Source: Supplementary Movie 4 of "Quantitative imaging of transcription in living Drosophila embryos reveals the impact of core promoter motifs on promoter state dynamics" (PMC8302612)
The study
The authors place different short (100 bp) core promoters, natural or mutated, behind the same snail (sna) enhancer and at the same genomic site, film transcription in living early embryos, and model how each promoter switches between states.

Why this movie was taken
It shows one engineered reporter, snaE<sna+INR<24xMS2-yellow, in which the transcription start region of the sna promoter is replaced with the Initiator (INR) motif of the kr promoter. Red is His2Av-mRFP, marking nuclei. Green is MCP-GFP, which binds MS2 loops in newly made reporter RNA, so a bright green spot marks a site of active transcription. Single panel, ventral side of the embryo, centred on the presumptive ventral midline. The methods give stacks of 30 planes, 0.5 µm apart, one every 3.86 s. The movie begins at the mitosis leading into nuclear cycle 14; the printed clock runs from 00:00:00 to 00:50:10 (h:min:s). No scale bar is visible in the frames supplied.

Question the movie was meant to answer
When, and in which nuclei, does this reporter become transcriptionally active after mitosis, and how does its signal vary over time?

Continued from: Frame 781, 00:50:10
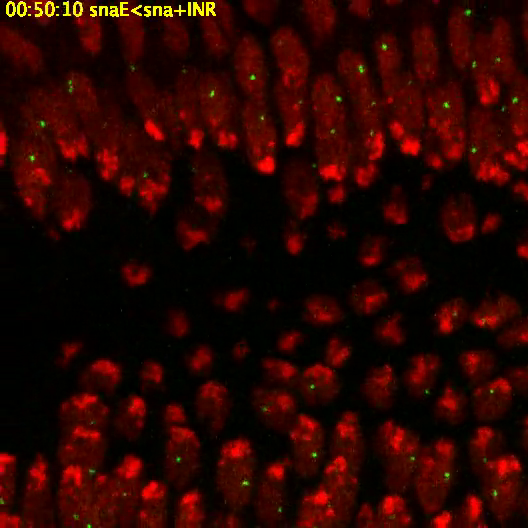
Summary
The sna enhancer, normally driven by Dorsal and Twist, acts here through a sna promoter carrying the kr Initiator, and MCP-GFP foci report nascent RNA. At 00:00:00 the thirteenth division is crossing the syncytium with a lag of somewhat under a minute and no reporter activity is detectable. Daughters become compact by 00:01:48, then swell and loosen their chromatin by 00:02:49. Meanwhile the sheet of nuclei surges toward the early-dividing end, then recoils only partway, coming to rest near 00:04:10.

Sustained transcription begins around 00:04:07 and spreads nucleus by nucleus to about 40% by 00:09:46, just over three-quarters by 00:16:05 and about nine-tenths from 00:22:00 onward. Promoters then pulse without collective shutdown, and the fluctuations of neighbouring nuclei are uncorrelated, probably because initiation repeatedly pauses and resumes locally. From about 00:41 one flank starts moving toward the midline, and by 00:44:31 the ventral furrow is forming, presumably by apical actomyosin contraction; midline nuclei then sink from view.

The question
Largely answered for timing. After mitosis the reporter stays silent for three to four minutes; weak foci at 00:03:36 were at most short bursts, and the first lasting site dates from about 00:04:07. Activation is scattered, with no relation to position along the mitotic wave; half of the nuclei have started by about 00:11 and nine-tenths by about 00:22, and all but one of 100 tracked nuclei fire at some time before gastrulation. Individual foci dim, recover or vanish, as at 00:13:53 and 00:22:54 to 00:25:51. After about 00:44:31, sinking makes active fractions unreliable.

Other films of the study, one embryo each, suggest what the Initiator does. With the unmodified sna promoter more nuclei are already active early (roughly a third to two-fifths near 00:06, against about a fifth here), although that film is a processed false-colour map. With the kr promoter activation is slower and only about two-thirds of nuclei are active at once. Whether Initiator-linked pausing causes the delays still needs modelled single-nucleus traces from several embryos.

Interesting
First, the sheet's surge and partial recoil (about 00:00:50 to 00:04:10) travels behind the mitotic wave, as in other fly embryos, where displacements follow the anaphase front (PMC3813724). It probably reflects spindle pushing and elastic return through the cortex. I am confident of the movement, not its cause; imaging actin and microtubules while weakening each could test it.

Second, two nuclei linked by a possible chromatin bridge (00:01:32 to 00:02:18) stayed small at 00:03:13; one later grew, while the other remained small and silent until it neared the field edge, and by 00:16:05 its neighbours had become wedges pointing toward it. It may be damaged and leaving the surface, with neighbours filling the space, but this is one case and many normal nuclei were also silent early. Laser-induced bridges with DNA-damage and reporter imaging could test it.

Third, as the furrow tilts cells onto their sides, foci in the elongated flank nuclei lie farther from the furrow-facing His2Av patches than nuclear chromatin does on average. The reporter may hold a fixed place in the known Rabl arrangement, with pericentromeric heterochromatin apical (PMC8116211). The separation is measurable, its cause a guess. Labelling centromeres and the reporter DNA, active or silent, would show whether position depends on transcription.

